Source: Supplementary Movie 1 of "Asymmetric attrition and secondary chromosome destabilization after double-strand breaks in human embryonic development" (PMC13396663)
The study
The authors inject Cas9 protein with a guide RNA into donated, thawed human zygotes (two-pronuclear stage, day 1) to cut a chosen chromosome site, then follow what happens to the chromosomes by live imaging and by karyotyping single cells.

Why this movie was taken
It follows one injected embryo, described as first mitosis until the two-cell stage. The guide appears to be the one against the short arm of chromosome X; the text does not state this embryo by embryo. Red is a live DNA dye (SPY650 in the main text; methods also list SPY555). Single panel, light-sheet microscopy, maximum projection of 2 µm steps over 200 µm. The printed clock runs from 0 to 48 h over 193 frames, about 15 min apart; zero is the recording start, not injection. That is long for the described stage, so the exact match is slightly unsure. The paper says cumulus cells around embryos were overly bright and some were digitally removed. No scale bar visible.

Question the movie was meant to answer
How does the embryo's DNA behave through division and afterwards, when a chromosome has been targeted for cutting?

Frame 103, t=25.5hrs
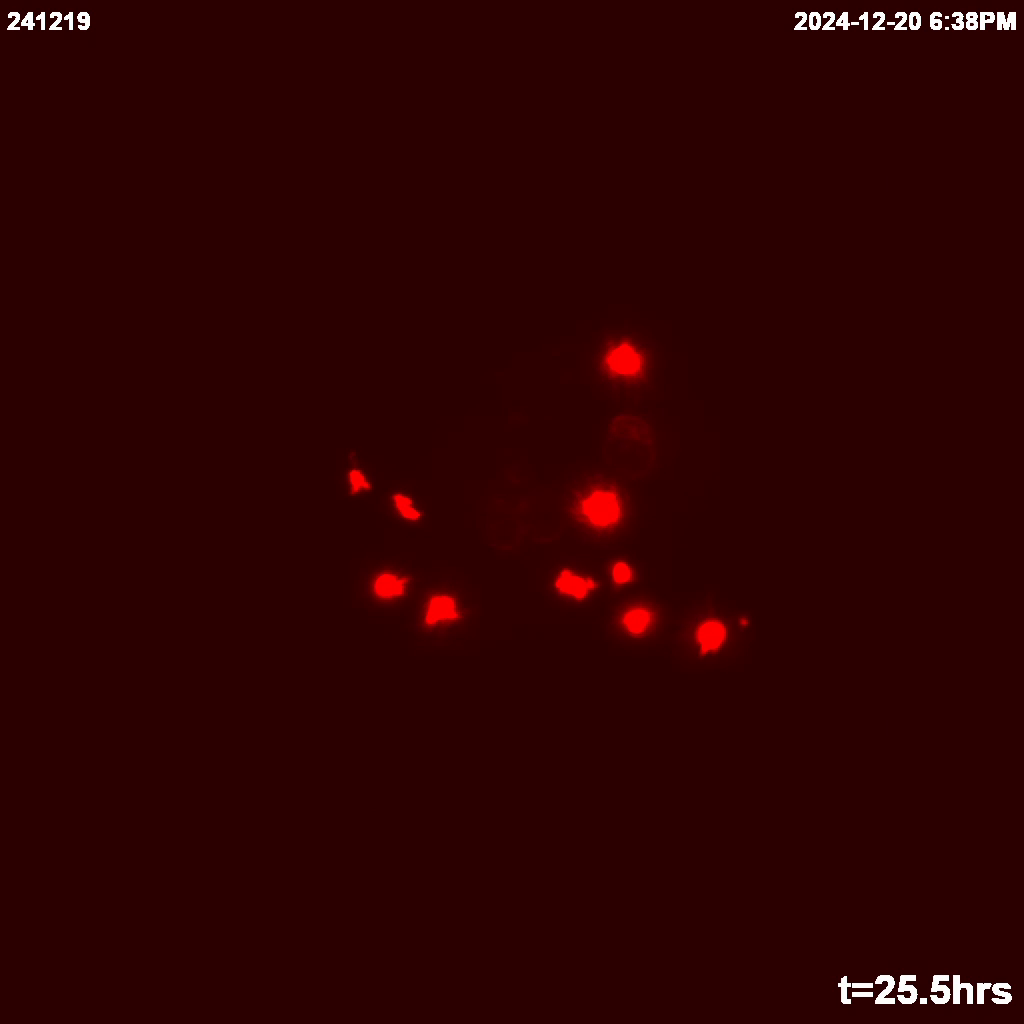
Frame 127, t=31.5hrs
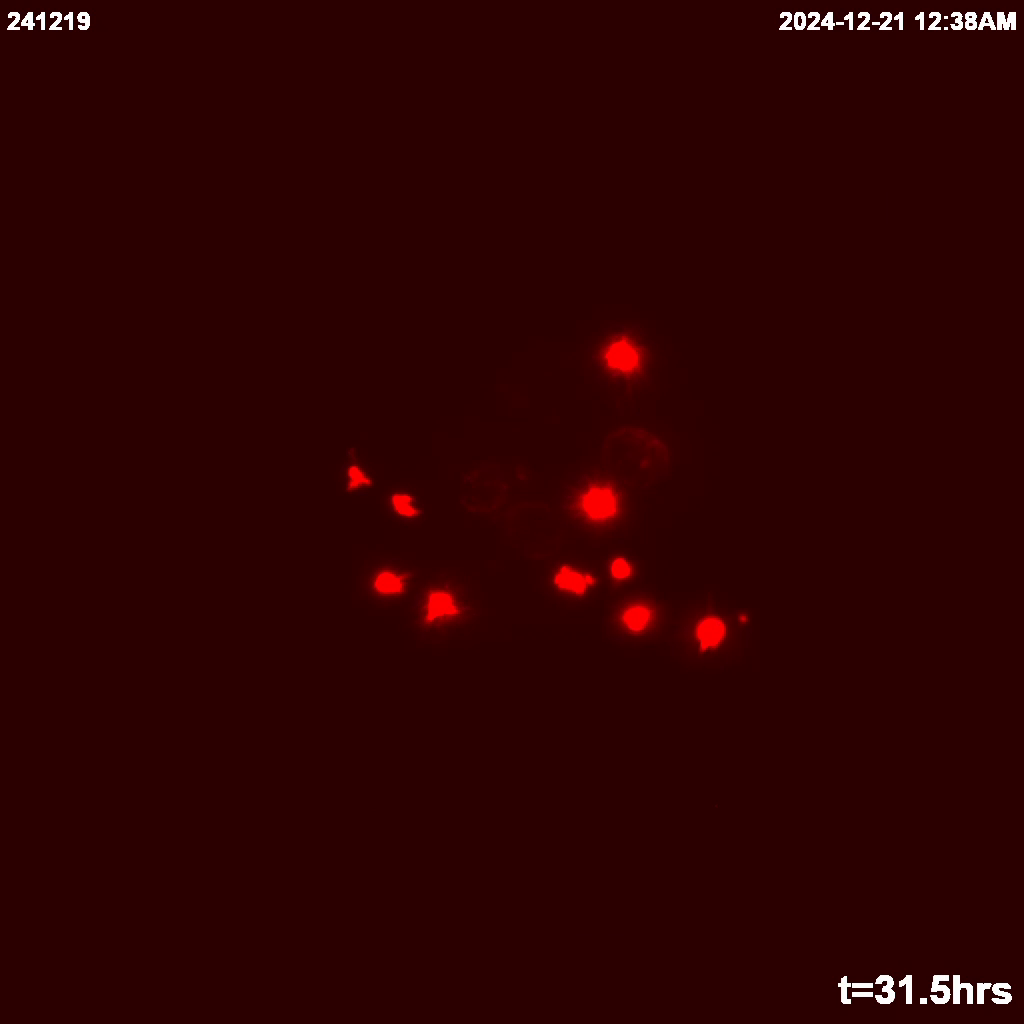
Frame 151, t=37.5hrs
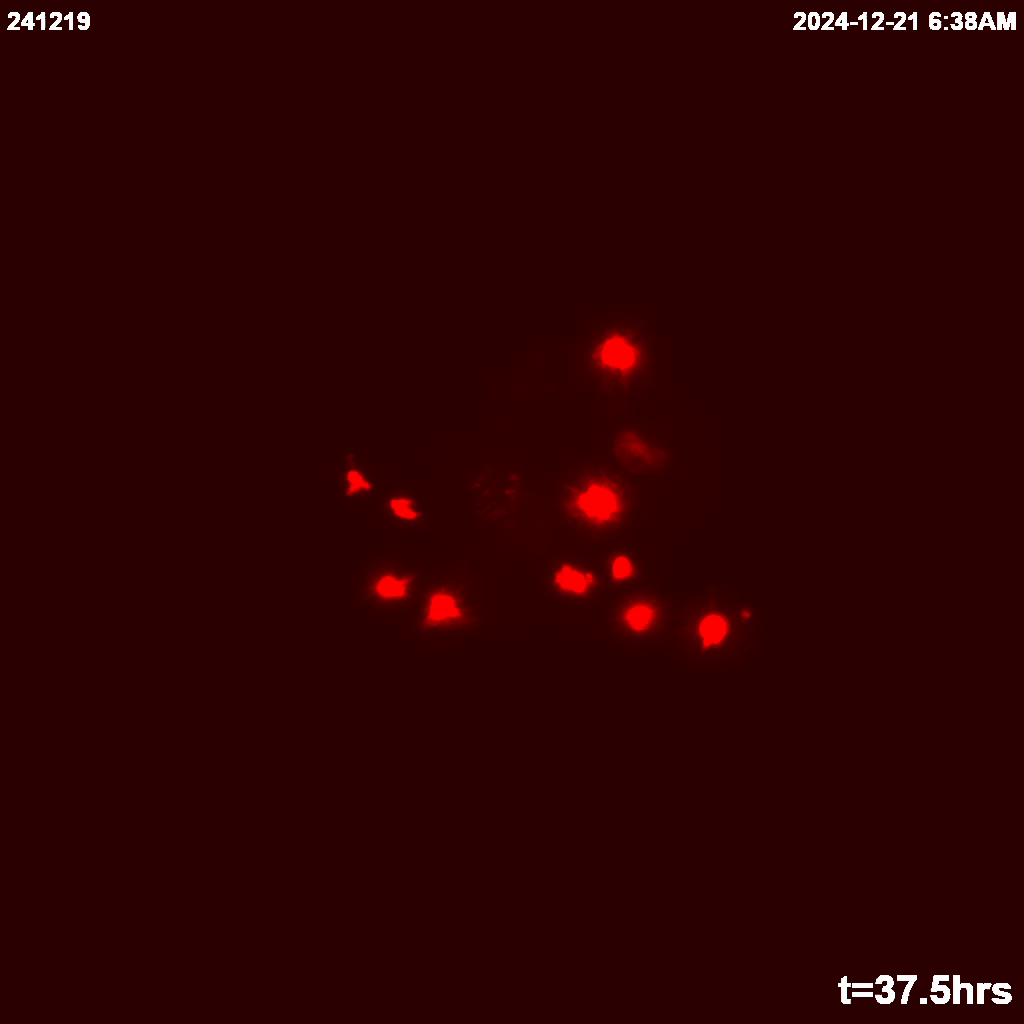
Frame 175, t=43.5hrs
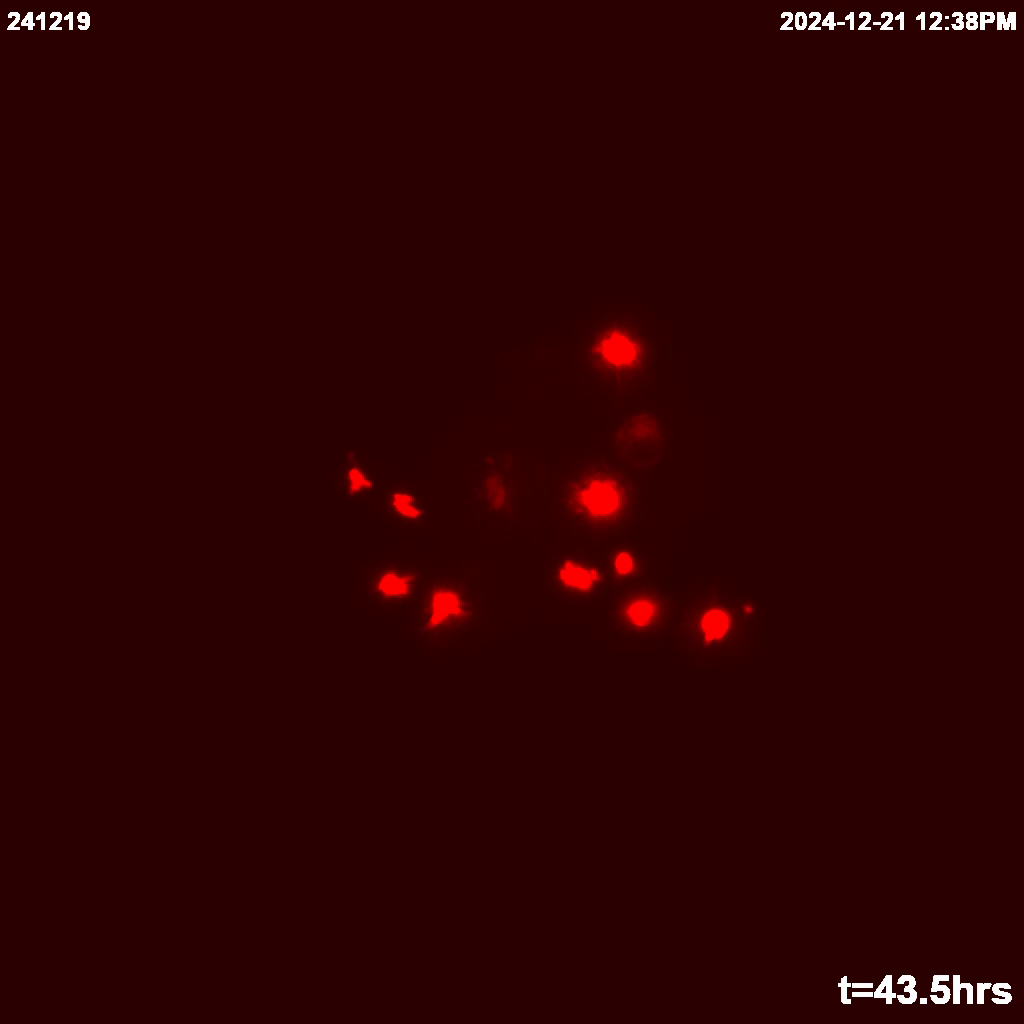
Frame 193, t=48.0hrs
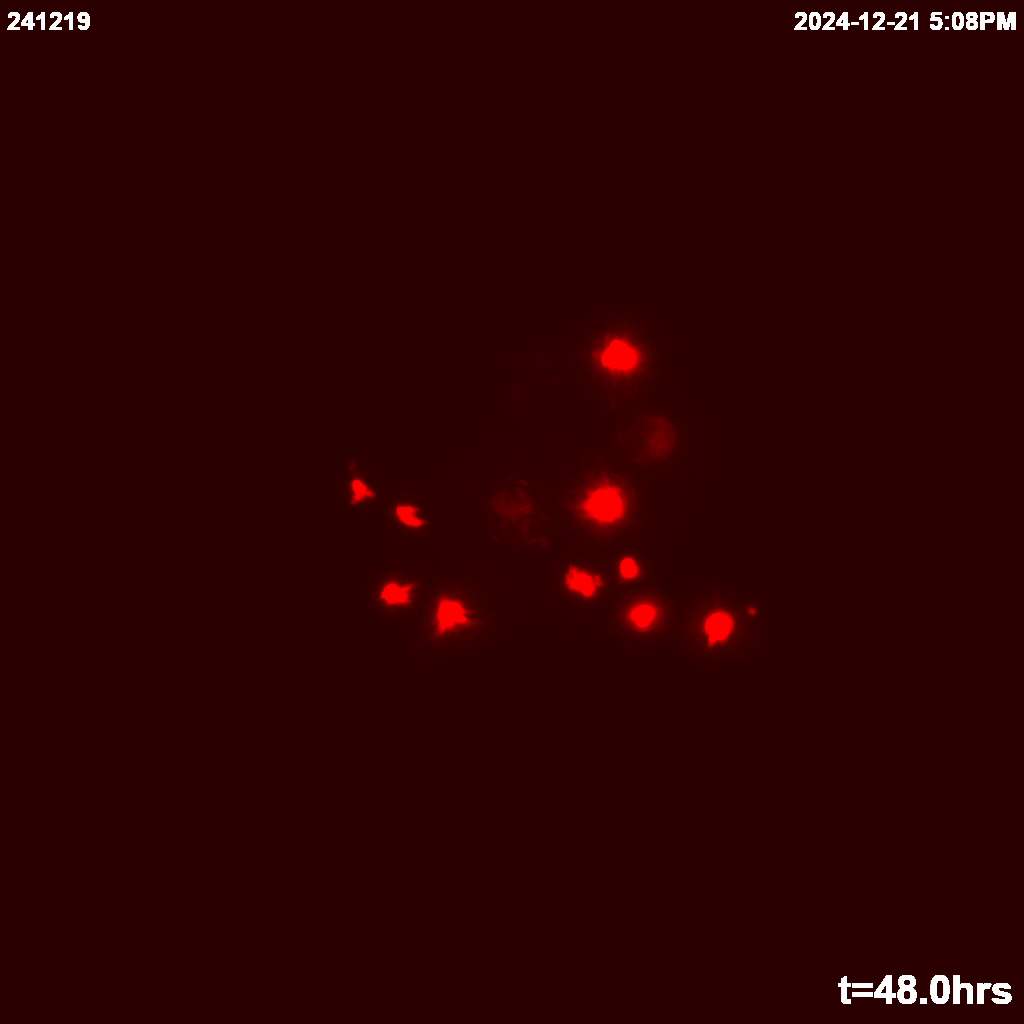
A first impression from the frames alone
A single micronucleus-like body becomes two equal dots without a cell division, and both stay apart from the later chromatin mass. The notes, which sampled this interval more finely, record one body that widens at 36.0 h and is replaced by two dots of similar brightness by 36.5 h, together matching the original. The sheets show two dots at 37.5 and 38.2 h, still lying outside the condensing mass at 39.8 to 41.0 h. Sister copies of one replicated acentric fragment losing cohesion inside, or after rupture of, a micronucleus would fit, and would mean a broken arm can double in copy number without segregating. The unusual part is the timing, about 26 h after anaphase and before the main nucleus of the same cell visibly condenses. Two pieces of a pulverised small chromosome, or two overlapping bodies rotating into view, remain possible.

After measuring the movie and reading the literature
Stray chromosome piece becomes two dots, already reported
In one human two-cell embryo, a piece of broken chromosome outside the nucleus sharpens into one bright body and then two similar dots before its cell's nucleus condenses, an event the authors themselves show and explain in their Figure 4B.

In one cell of one embryo, a small DNA body beside the upper nucleus of the left, binucleate daughter sharpens late in interphase and at 36.25 h resolves into two dots. They are unsaturated, similar in brightness (dimmer/brighter median 0.83) and present in 24 of 24 frames 146-169. The split comes about 26 h after anaphase and about 4 h before that cell's main nucleus condenses. That much of the first reader's account is right.

Three parts of it do not stand as written. The match between the two dots and the original body depends on the method: fitted signal gives a ratio of 0.95, but apertures and thresholded sums give 1.49 and 1.52. In a compressed maximum projection I cannot say which is true. The body was already elongated or two-lobed hours earlier, so the movie shows two parts becoming resolvable and cannot show a unit dividing. And the dots do not stay apart for good: one touches the chromatin mass at 41.75-42.25 h and the material abuts it from about 45 h.

The source paper reports the event. Fig. 4B arrows the two dots, labelled second interphase G2, +1 day, and the text says sister chromatids appeared as separate signals in mitosis and again towards the end of the second interphase, citing this movie. The review file repeats it, and a reviewer doubts that it is novel.

The authors' karyotypes show an Xp gain in one cell and a matching loss in its sister. So the extra copy can be explained by both sister chromatids going to one daughter at the first division, and the dots are best read as those two former sisters, each perhaps copied since. This is inference: I did not track the fragment without a break, and no probe identifies it here. Newly made sisters parting remains possible, since signal rose before the split and, by two of three methods, across it.

None of the four other movies opened shows the same event. Movie 4 has a related one at mitotic entry, shown in Supplementary Fig. 6A. Movie 2, whose nuclei do not condense again, and the control Movie 6 show no bright pair at the frames viewed.

What is left as new is the lead of the micronucleus over its own nucleus, in one abnormal, slow cell. The finding is real but already in the paper.

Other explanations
(1) New sisters, made by replication inside the micronucleus, part in G2 (first reader). For: signal rises before the split (1.8- to 2.5-fold), and by two of three methods across it; the authors say such micronuclei can replicate. Against: the rise is also expected from condensation of a small body over a hazy background; two entities were already seen at anaphase and the extra copy needs no second replication. 0.18. (2) Two unrelated bodies overlapping in projection and rotating into view. For: two-lobed earlier, and overlap would under-count the signal beforehand. Against: the pair then persists about 6 h. 0.07. (3) A damaged fragment in two pieces. For: known for micronuclear chromosomes (PMC10307639). Against: just two pieces of similar brightness. 0.09. (4) Compression, saturation or drift artefact: two unsaturated dots in 24 of 24 frames. 0.01.

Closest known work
PMC13396663 (source; opened): the same event in the same movie with the same sister-chromatid reading. Left as new: only frame timing and the lead over the main nucleus, n=1. PMC8494802 (opened, passages): Cas9-cut mouse embryos, acentric fragments form micronuclei, mis-segregate to one daughter and replicate poorly; the passages read show no live one-to-two split. PMC7886193 (opened, passages): Drosophila acentric sisters stay paired after cohesin removal and part late by resolving DNA intertwining; there in anaphase, over minutes. PMC10307639 (opened, passages): acentric pieces from micronuclei cluster and pass to one daughter; pulverised chromosomes in cancer cells.

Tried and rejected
The right-hand daughter has two faint specks at frames 146-147, at the edge of its nucleus next to a cumulus cell; not the reported event. One- versus two-Gaussian fits: two fits better in all frames before the split, so 'one body' cannot be shown from the projection. Signal conservation: my first fit gave 0.95, and the aperture and threshold checks gave 1.49 and 1.52, so the claim that the split adds no signal was withdrawn. A cumulus spot as brightness reference: window almost empty, discarded. Fig. 4B was not numerically registered to the movie.

